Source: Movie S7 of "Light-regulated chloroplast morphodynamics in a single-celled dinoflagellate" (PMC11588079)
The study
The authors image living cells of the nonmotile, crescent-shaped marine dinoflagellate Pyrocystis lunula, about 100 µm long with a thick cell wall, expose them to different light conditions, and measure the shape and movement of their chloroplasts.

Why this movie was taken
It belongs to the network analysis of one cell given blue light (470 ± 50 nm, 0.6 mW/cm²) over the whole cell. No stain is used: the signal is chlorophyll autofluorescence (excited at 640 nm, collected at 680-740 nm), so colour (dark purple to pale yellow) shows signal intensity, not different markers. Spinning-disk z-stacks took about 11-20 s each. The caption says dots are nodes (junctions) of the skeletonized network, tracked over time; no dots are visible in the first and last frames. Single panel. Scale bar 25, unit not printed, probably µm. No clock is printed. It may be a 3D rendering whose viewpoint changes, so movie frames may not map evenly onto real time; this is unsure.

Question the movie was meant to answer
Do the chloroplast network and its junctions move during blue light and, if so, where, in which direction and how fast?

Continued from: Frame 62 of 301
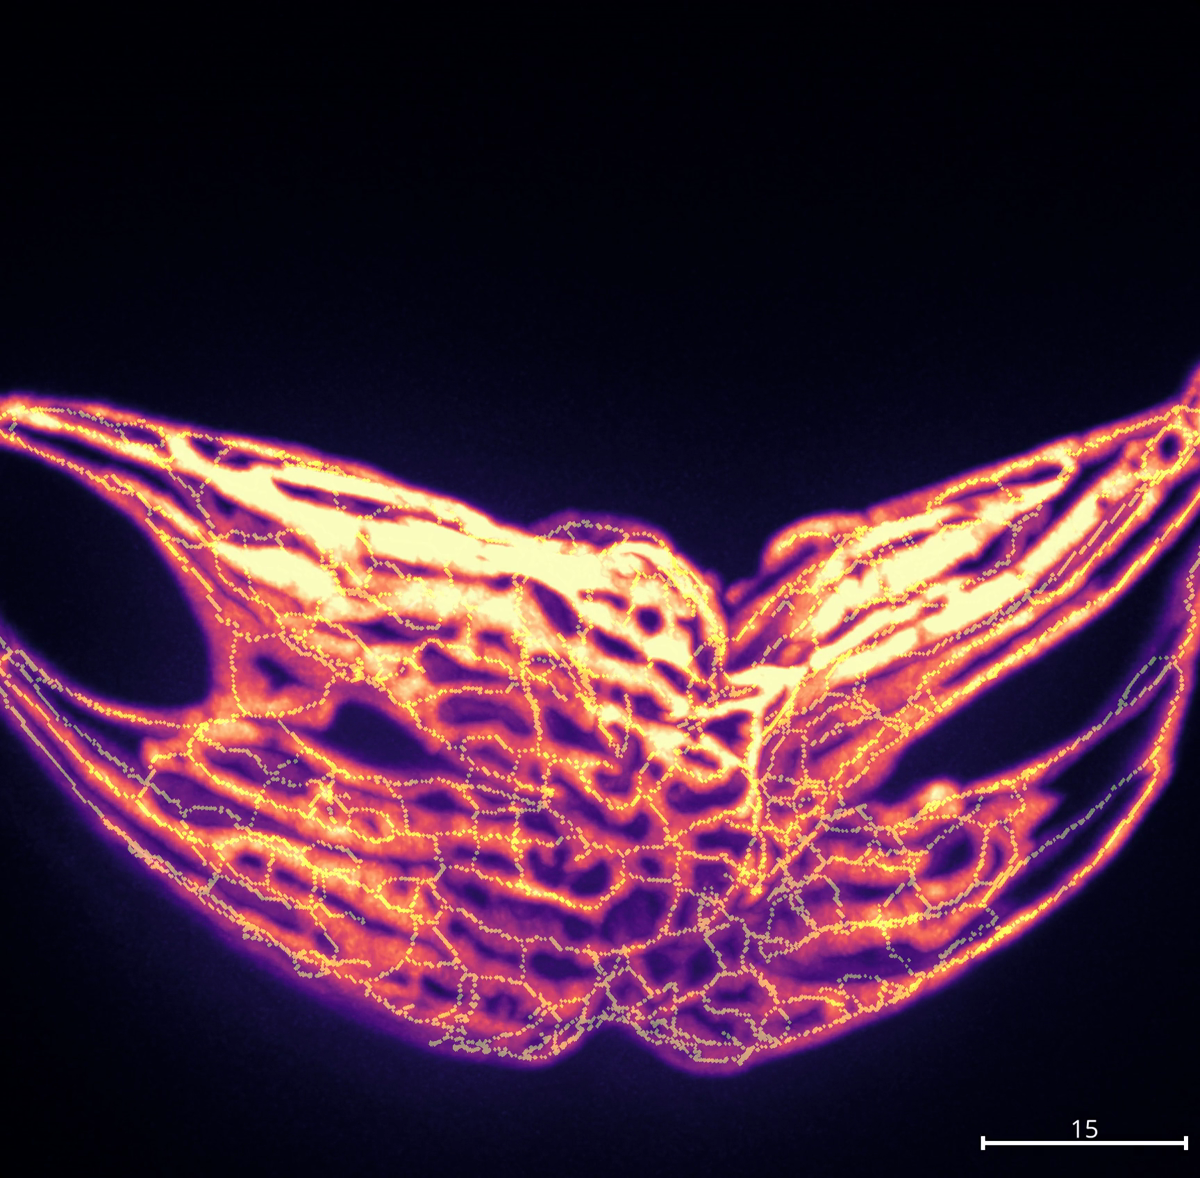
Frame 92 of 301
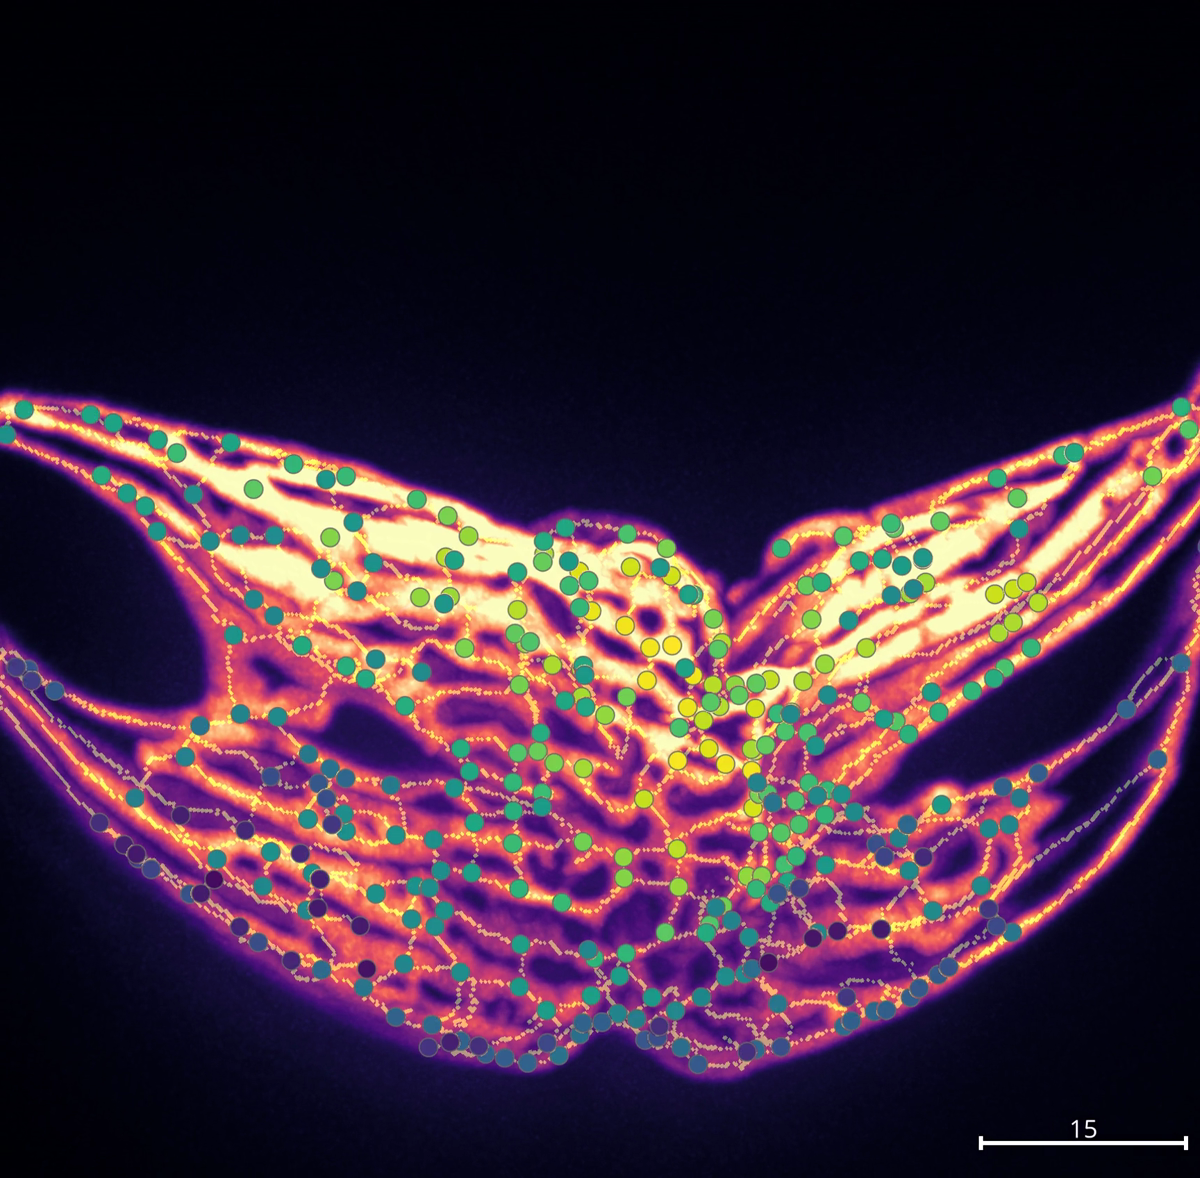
The chloroplast network is holding still and extended. Forks, gaps and the small ring by the concave edge keep their places to within the slight zoom, and even the apparent shortening has stopped, as expected if the view, not the plastid, had been turning.

Its junctions are now marked by large dots where chains meet, so the fine chains are the skeleton itself, correcting my earlier reading of their points as possible junctions. Junctions crowd the central mesh, while strands bordering the vacuole-like spaces run far without branching. A pull on an arm would therefore pass along few paths before being shared among many links near the centre.

Dot values are unexplained, but probably encode depth. They grade smoothly from the concave centre to the convex margin, the lowest often lie on faint, partly hidden chains, and contrasting values overlap in the arms. That supports strands layered through the cell's volume. They cannot yet be read as speed, and no blue-light response is visible.

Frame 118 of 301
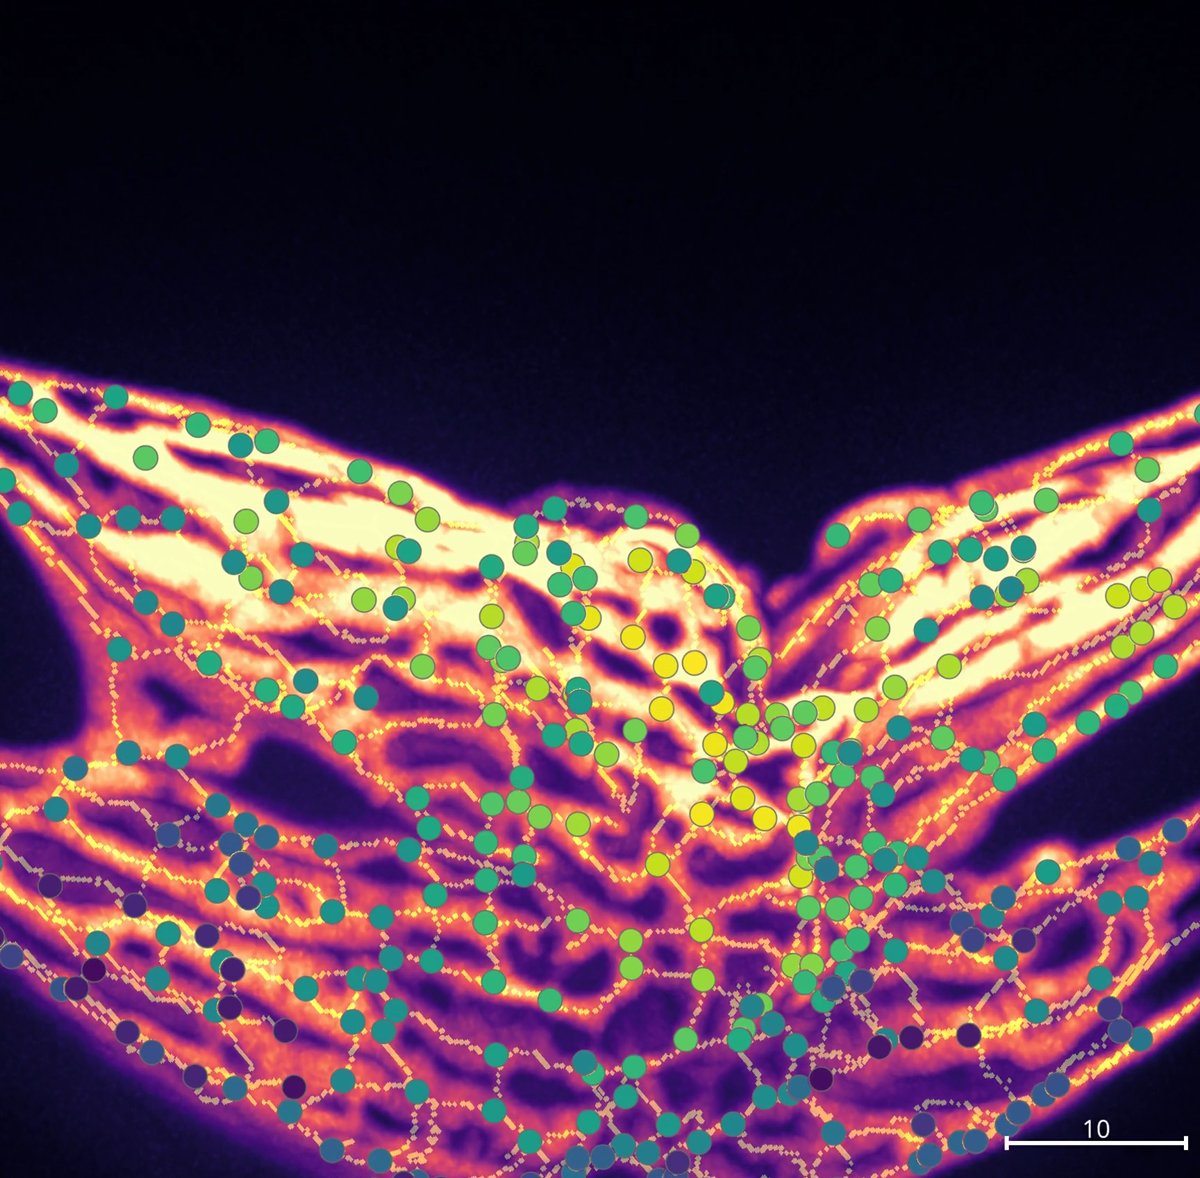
The chloroplast network holds its extended arrangement, and its junctions show no movement of their own. Neighbours and opposite-arm junctions separate by the same 31% along and across the cell, matching the scale bar, so this is zoom without further tilt. Over roughly 30 scale units, any real displacement would have to be below about half a unit. No strand breaks or fuses, and each junction keeps its value, so this is probably still one time point, not a cell resisting blue light.

The closer view shows how the plastid is built. Strands about 1-2 units wide surround gaps of only a few units in the central mesh. Just to one side of the centre, many junctions form a dense band across the cell, where the long strands of one arm meet the mesh. Cross-links there could spread an arm's pull among many strands, but some may be artefacts of skeletonizing overlapping plastid, so their persistence through time will be the test.

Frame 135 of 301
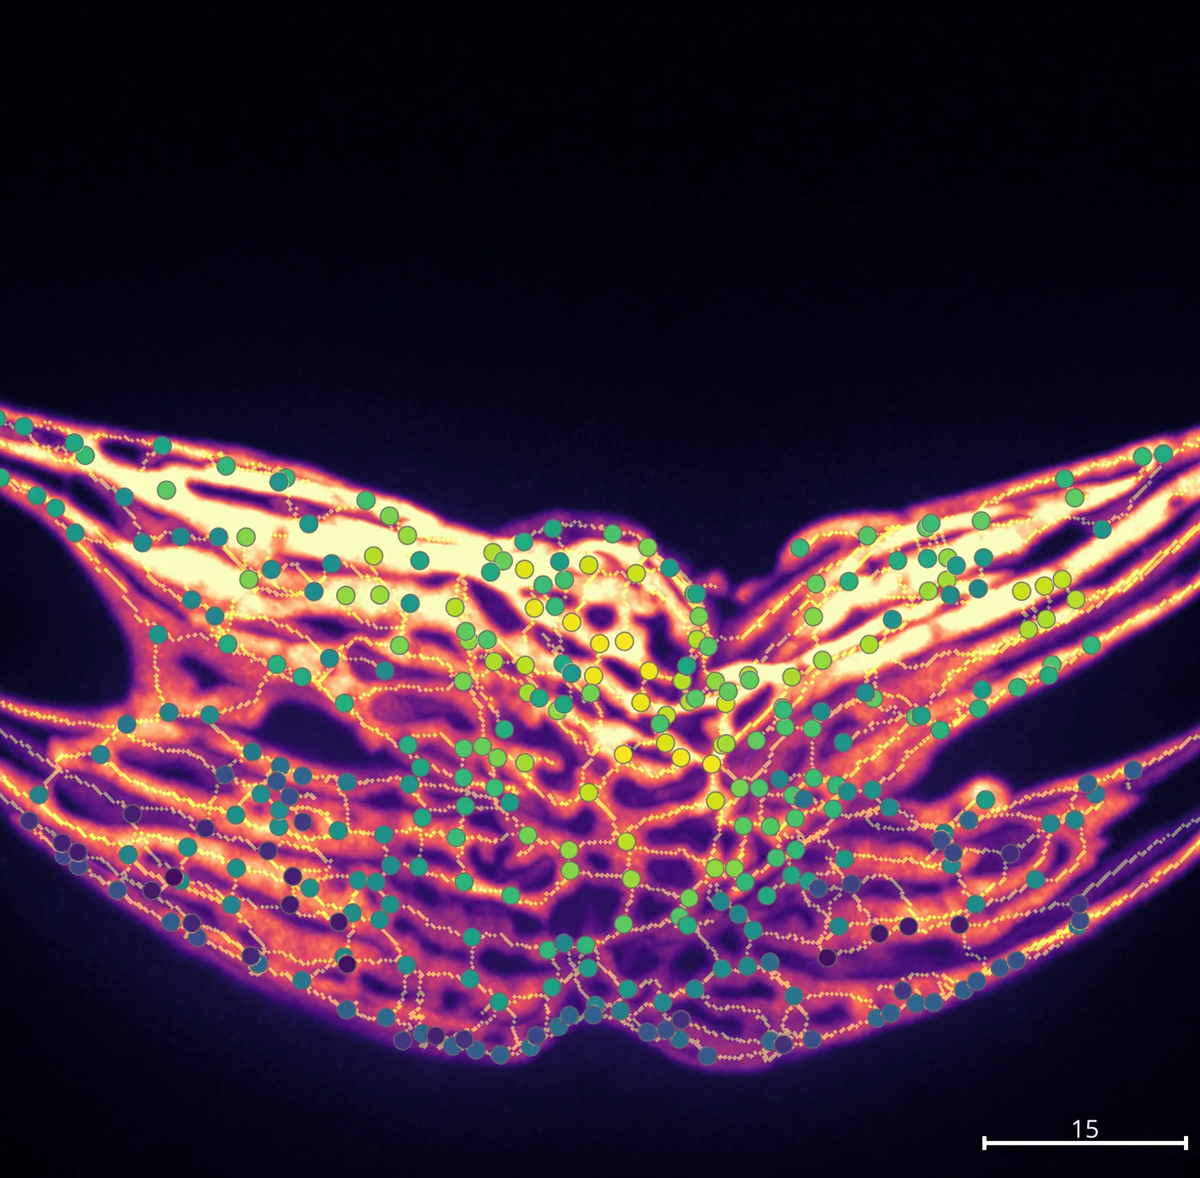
The chloroplast network still shows no transport of its own. Against the scale bar, junctions in opposite arms lie about 19% farther apart along the cell while its depth is unchanged. Plastid spreading into both horns could lengthen it too, but that would carry junctions outward in opposite directions. Instead, low-value junctions in both arms slide the same way relative to high-value ones near the centre, by about 6-7 scale units, keeping their neighbours and values, as expected if the viewpoint is turning back.

That coherent sliding strengthens the reading of junction values as depth, and suggests plastid layers roughly ten units apart, so junctions hold a volume rather than line a sheet. The dense cross-cell band I described spreads to nearly twice its width, so it was partly strands overlapping at different depths and is weaker evidence for a load-sharing zone. The central gaps, ring and rounded lobe persist, so any blue-light response remains unseen.

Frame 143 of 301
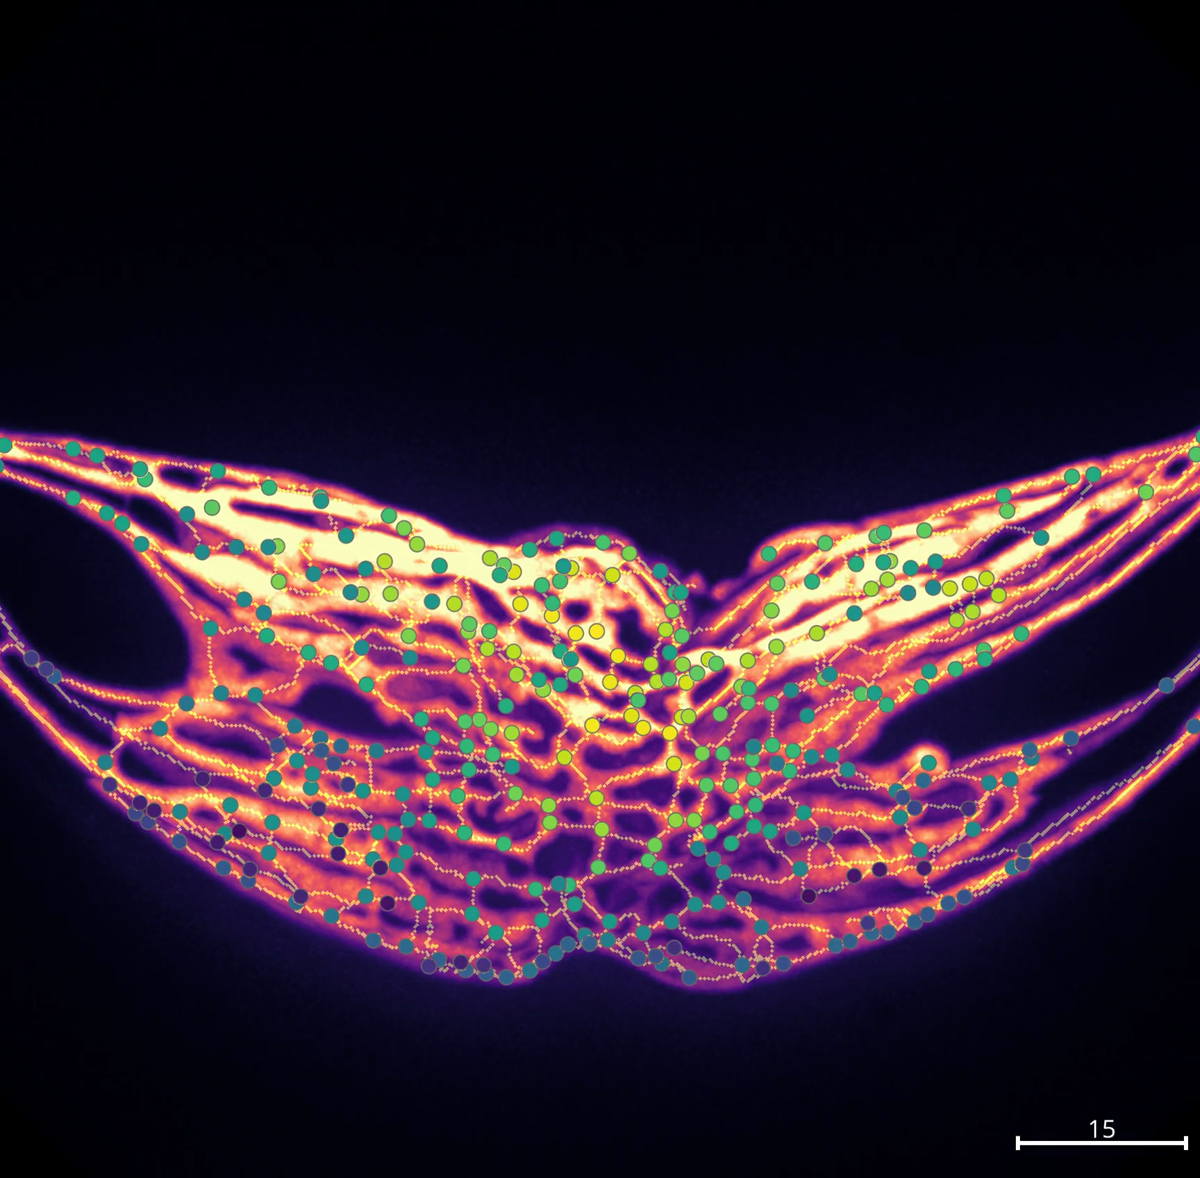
The chloroplast network stays extended and still shows no transport of its own. Against the scale bar, matching junctions in opposite arms separate by only another 4-5% along the cell while its depth stays constant. Low-value junctions in both arms continue sliding the same way, by about 2-4 scale units, past high-value ones near the concave centre. Plastid spreading into the horns would instead send the arms in opposite directions, so the turning view remains the better explanation.

As more of the arms comes back into view, slender, sparsely branched strands still run past the vacuole-like spaces toward both horns, and the rounded lobe keeps its attachments. These exposed parts have not withdrawn. The gaps between plastid strands also remain open; if blue light later drives compaction, they could probably narrow and let the connected mesh fold inward without breaking. That is only a structural possibility here, since no gap is seen closing.

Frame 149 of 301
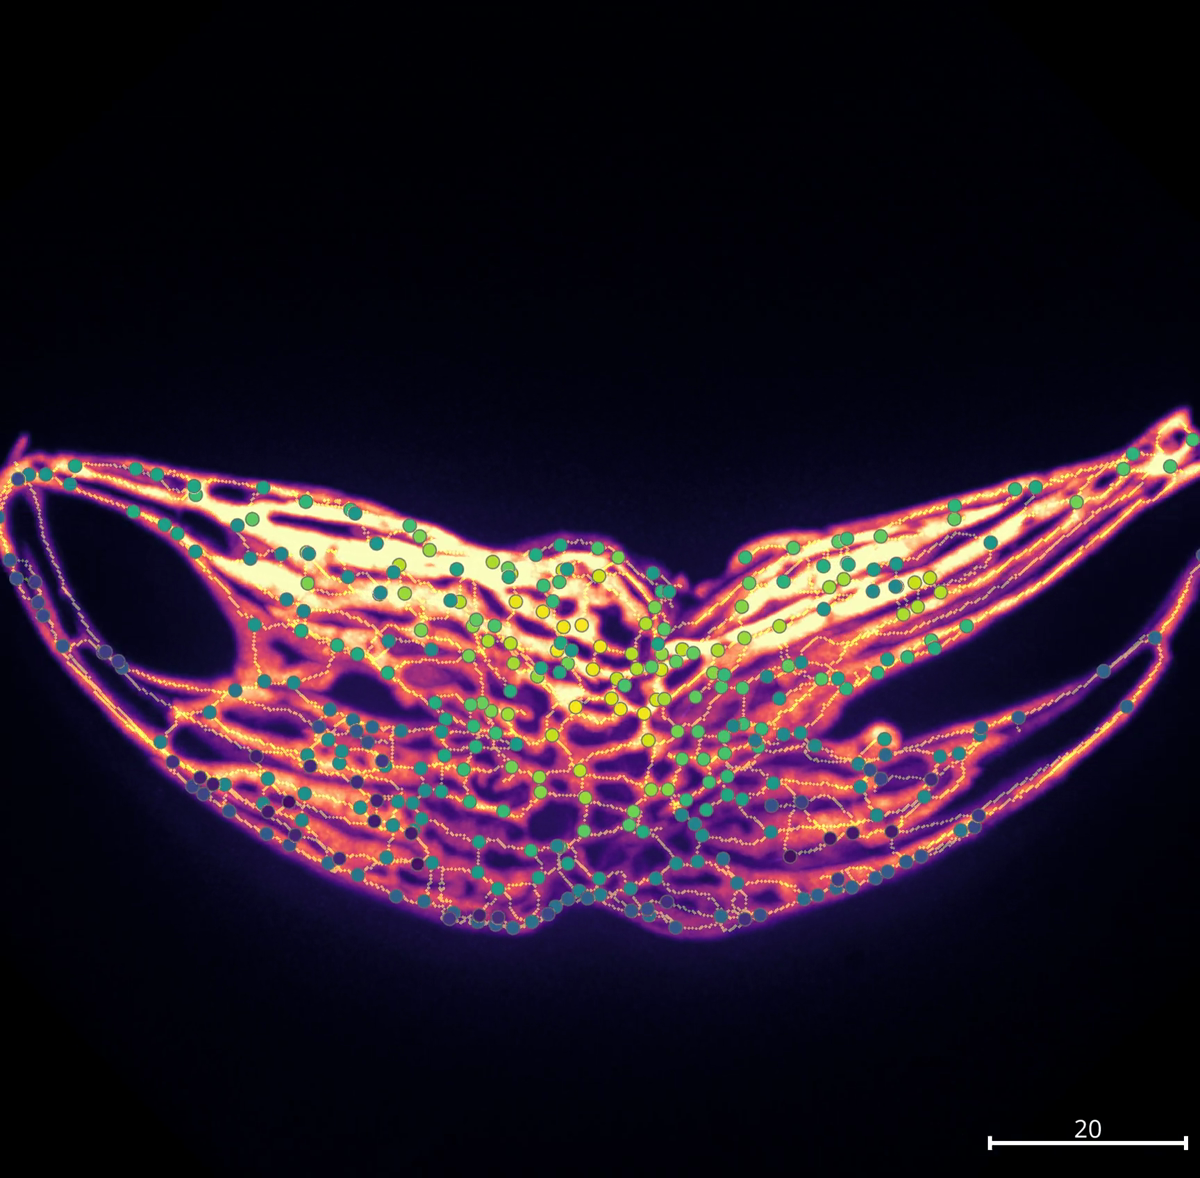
The chloroplast network stays extended, with no retraction or remodelling of its own. Against the scale bar, junctions in opposite arms keep their spacing along the cell to within about 1%, and its depth is equally constant, yet low-value junctions in both arms still slide about 1-2 scale units past high-value ones. That pairing fits a view turning through nearly face-on, where projected length barely changes but layers at different depths still shift. Plastid transport would have to carry separate layers in opposite directions without distorting either.

The returning arm ends show how the plastid reaches the horns. Slender strands from the concave and convex sides meet around one vacuole-like space, forming a nearly closed loop; in the other arm, the inner strand joins the convex-margin strand. These joins enter the view already made, so no fusion is seen. Such loops probably keep the horn plastid connected by two routes, so inward traction could draw back both sides together. Whether blue light triggers this remains untested here.

